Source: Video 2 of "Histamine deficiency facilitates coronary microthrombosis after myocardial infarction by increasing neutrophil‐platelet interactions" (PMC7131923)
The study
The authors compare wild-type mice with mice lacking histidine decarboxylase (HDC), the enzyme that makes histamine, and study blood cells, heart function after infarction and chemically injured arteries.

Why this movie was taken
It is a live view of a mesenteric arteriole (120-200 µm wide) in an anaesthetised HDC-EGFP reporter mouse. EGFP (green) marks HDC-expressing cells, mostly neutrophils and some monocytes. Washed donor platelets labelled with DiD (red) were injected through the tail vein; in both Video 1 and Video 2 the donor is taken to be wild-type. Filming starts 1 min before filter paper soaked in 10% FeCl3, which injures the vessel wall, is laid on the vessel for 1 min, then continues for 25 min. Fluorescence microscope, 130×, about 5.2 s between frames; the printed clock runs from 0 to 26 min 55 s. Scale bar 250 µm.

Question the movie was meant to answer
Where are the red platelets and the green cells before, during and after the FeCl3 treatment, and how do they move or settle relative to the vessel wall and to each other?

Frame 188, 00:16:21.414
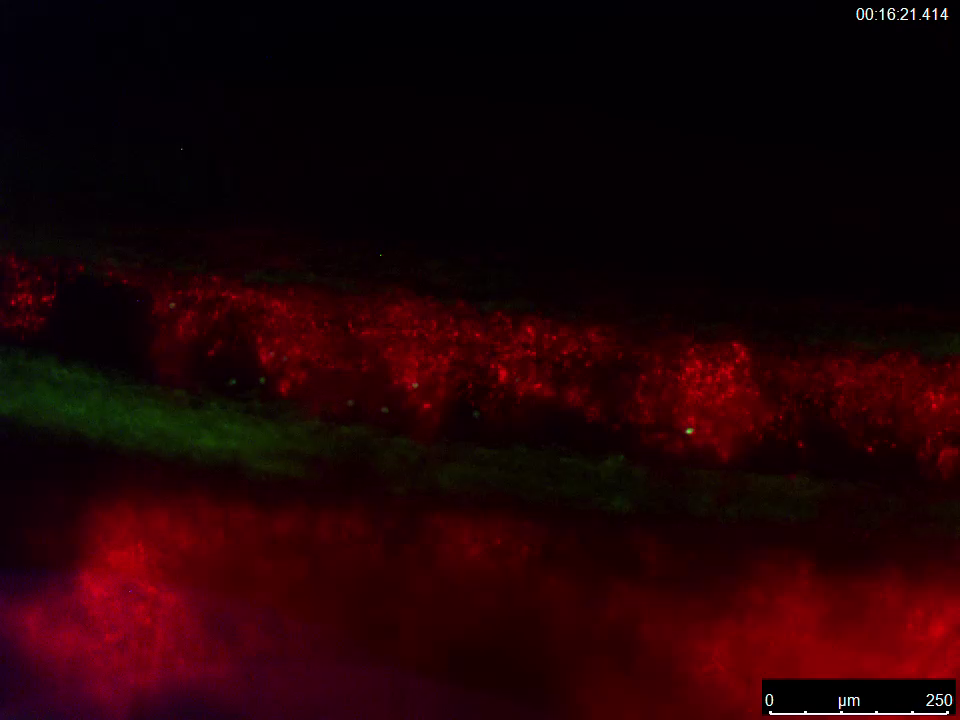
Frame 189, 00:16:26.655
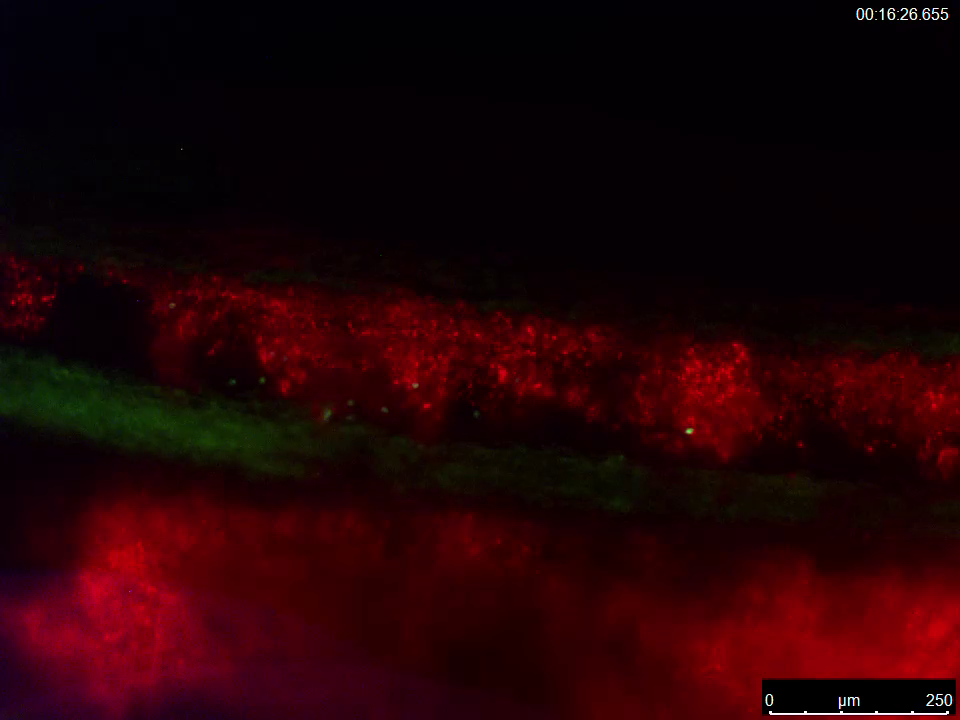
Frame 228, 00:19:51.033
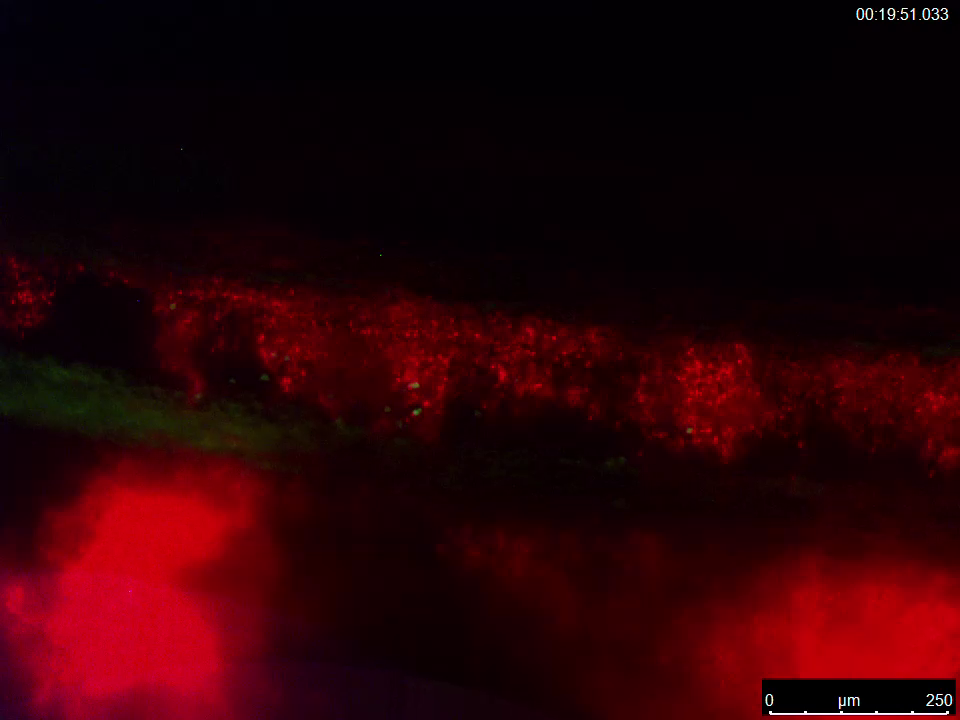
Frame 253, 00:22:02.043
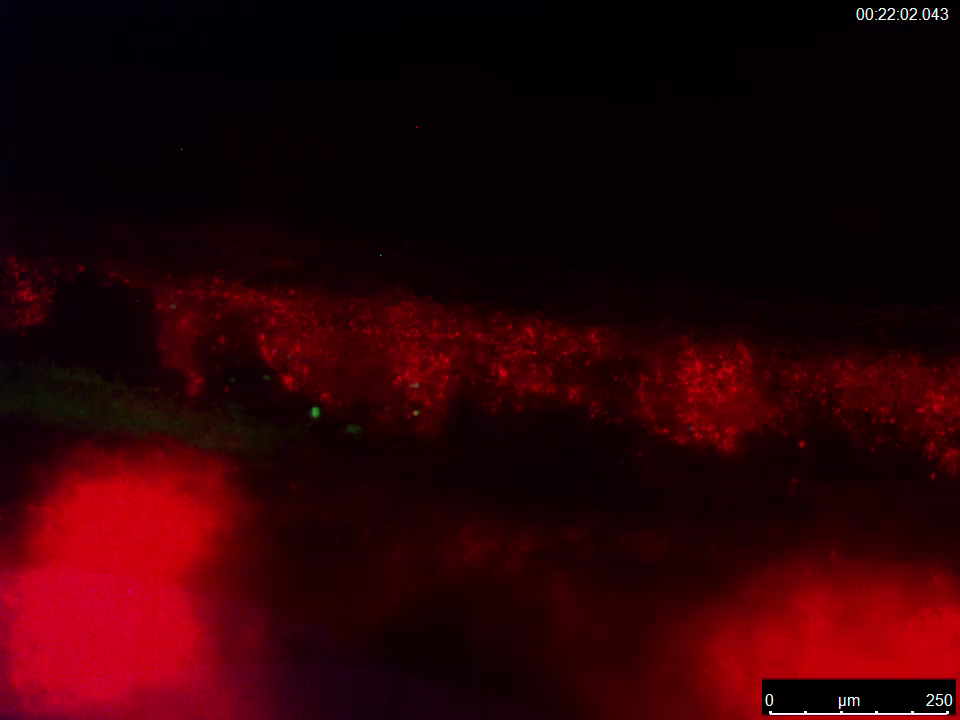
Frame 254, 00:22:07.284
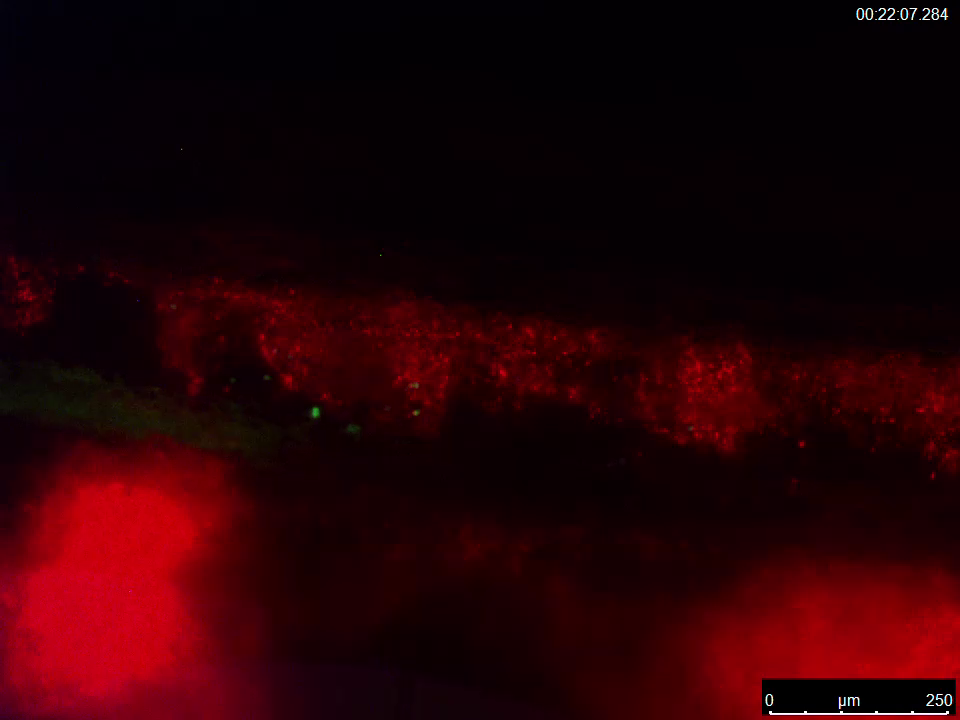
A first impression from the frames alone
A diffuse platelet column clears and a dense mass brightens within about a minute. Frames: after minutes of slow change, diffuse DiD signal withdraws about 200 µm, fastest from 18:11 to 19:14, while one mass becomes saturated and expands toward the arteriole. The arteriole clot does not move. The implied speed of a few micrometres per second is far below normal blood flow and seems fast for clot contraction alone. Inference: a plug may have slid, or flow may have reversed or drained after occlusion. Contraction may add to it.

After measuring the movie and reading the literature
Platelet column shortens and packs onto sliding plug
In one movie, a loose column of labelled platelets about half a millimetre long, lying beside the filmed arteriole, shortened by about a quarter within a minute and packed onto a dense plug that slid the same way; whether blood pressure pushed it or the clot contracted was not tested.

The cause is untested. These data contain no flow tracer and no contraction inhibitor, so they cannot say whether the platelet column was pushed or pulled. What follows is one event in one of three movies.

Beside the arteriole lies a second platelet-filled zone, probably a companion venule: the equivalent zone in the other wild-type movie has two visible walls, though only one is in view here. It fills with labelled platelets after FeCl3, densest at the left.

The motion itself is real. Between 18:27 and 19:14 the rear edge of a loose column ran left; from frame 205 to 225 it covered 160-230 µm, at up to 9.6 µm/s and about 3 µm/s on average. The plug's own texture slid about 44 µm. The span holding the middle 80% of the signal shortened by about 26%. The left gained what the middle lost, within clipping limits, and the total followed the overall brightness. The arteriole neither moved nor lost focus. The dense mass appeared to widen toward the arteriole by 21-31 µm, a figure that clipping and blur may inflate.

Slip under residual flow or pressure is my leading cause, at about even odds. With the event left out, detectable displacements before it were leftward 261 times and rightward 58, against 2,432 still comparisons, so leftward is this vessel's prevailing direction. Signal piled up behind the plug just beforehand, and the plug yielded as well. In s003 smaller, slower steps ran the same way.

Several measurements go against a simple push. The rear edge crept before the plug moved. Displacement grew steadily with distance from the plug, as uniform contraction would also give. All five usable upstream regions moved slightly right, by 0.9-4.6 px, while the column went left, although at the far right such shifts are not unusual. In s003 the leftward bias weakens late, 102 to 70. Contraction therefore stands at about 35%, and a mixture is likely. Flow reversal is less likely because the direction did not change from before to after.

The paper describes only the arteriole. Side-vessel label is visible but unmarked in Figs 1D and 6B, and the supplement does not mention it. Loose thrombi moved by flow (PMC5576334) and lodged pieces pushed on (PMC10275038) are already described. What remains new is one measured in vivo example, of modest interest.

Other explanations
1) Active platelet contraction as the main driver, about 35% (raised from the first draft). For: points (a)-(c) above. Against: the plug itself slid left; the phase starts and stops within about a minute, faster than usual clot contraction (established knowledge); the mass appeared to widen. A mixture of both is likely and not separable here. Untested: needs an inhibitor. 
2) Flow reversal or draining after occlusion, about 8%. Against: the direction is the prevailing one both before and after. For: upstream regions shifted right during the event, and absolute flow direction is not known. 
3) Focus, exposure, drift or splice artefact, about 4%. Against: stationary arteriole, stable sharpness, total following overall brightness, stepwise texture motion. Brightness did fall 7% across the event. 
4) The zone is not a vessel, about 3%. Against: clumps travel along it; the like zone in s003 has two visible walls. In the main movie only one wall is in view.

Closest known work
Nearest: PMC10275038 (opened, passages), a simulation in which large weakly bonded thrombus pieces peel off, are carried downstream, lodge and block, then are pushed further. Same mechanics as the preferred cause; differs in being arterial and computed, without a measured compaction. PMC5576334 (opened, passages): FeCl3-injured mouse carotid; loosely packed thrombi of 100-200 µm are detached by flow, mostly in beta3-mutant mice. Same: flow moves large loose thrombi in vivo; differs: washed away, not packed. PMC7596481 (opened, passages): in vitro occlusive clots and their shrinkage; cites contraction under flow, fastest at the downstream side, which supports the contraction rival. PMC6524864 (opened, passages): venous clot contraction, in vitro kinetics and ex vivo thrombi. PMC9629830 (opened, passages): same FeCl3 mesenteric arteriole assay, nothing on this in the passages read. PMC8619398 (opened, passages): distinguishes embolization from loss of single platelets. Left as new: only a measured in vivo example of a column shortening by about a quarter onto a sliding plug in one side vessel.

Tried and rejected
Drift, defocus and splice at the event. Pure brightening without transport. Rightward recoil of the far-right clot as proof of tension: larger rightward runs occur at frames 281-287, and the event window is only at the 87th-92nd percentile there; kept, however, as a measurement against a simple push. The first direction count included the event itself, so it was redone with the event removed. Block matching at x=340, y=550 failed in the fastest step (correlation 0.24 at 215), so edges, plug texture and signal quantiles were used. The region at x=860 was static because it overlaps the scale bar, so it was dropped. Threshold edges in s003 jump between clumps, so s003 was judged from kymographs and sheets. Fixed-threshold growth toward the arteriole (y 508 to 476) overstated it; relative levels are used.

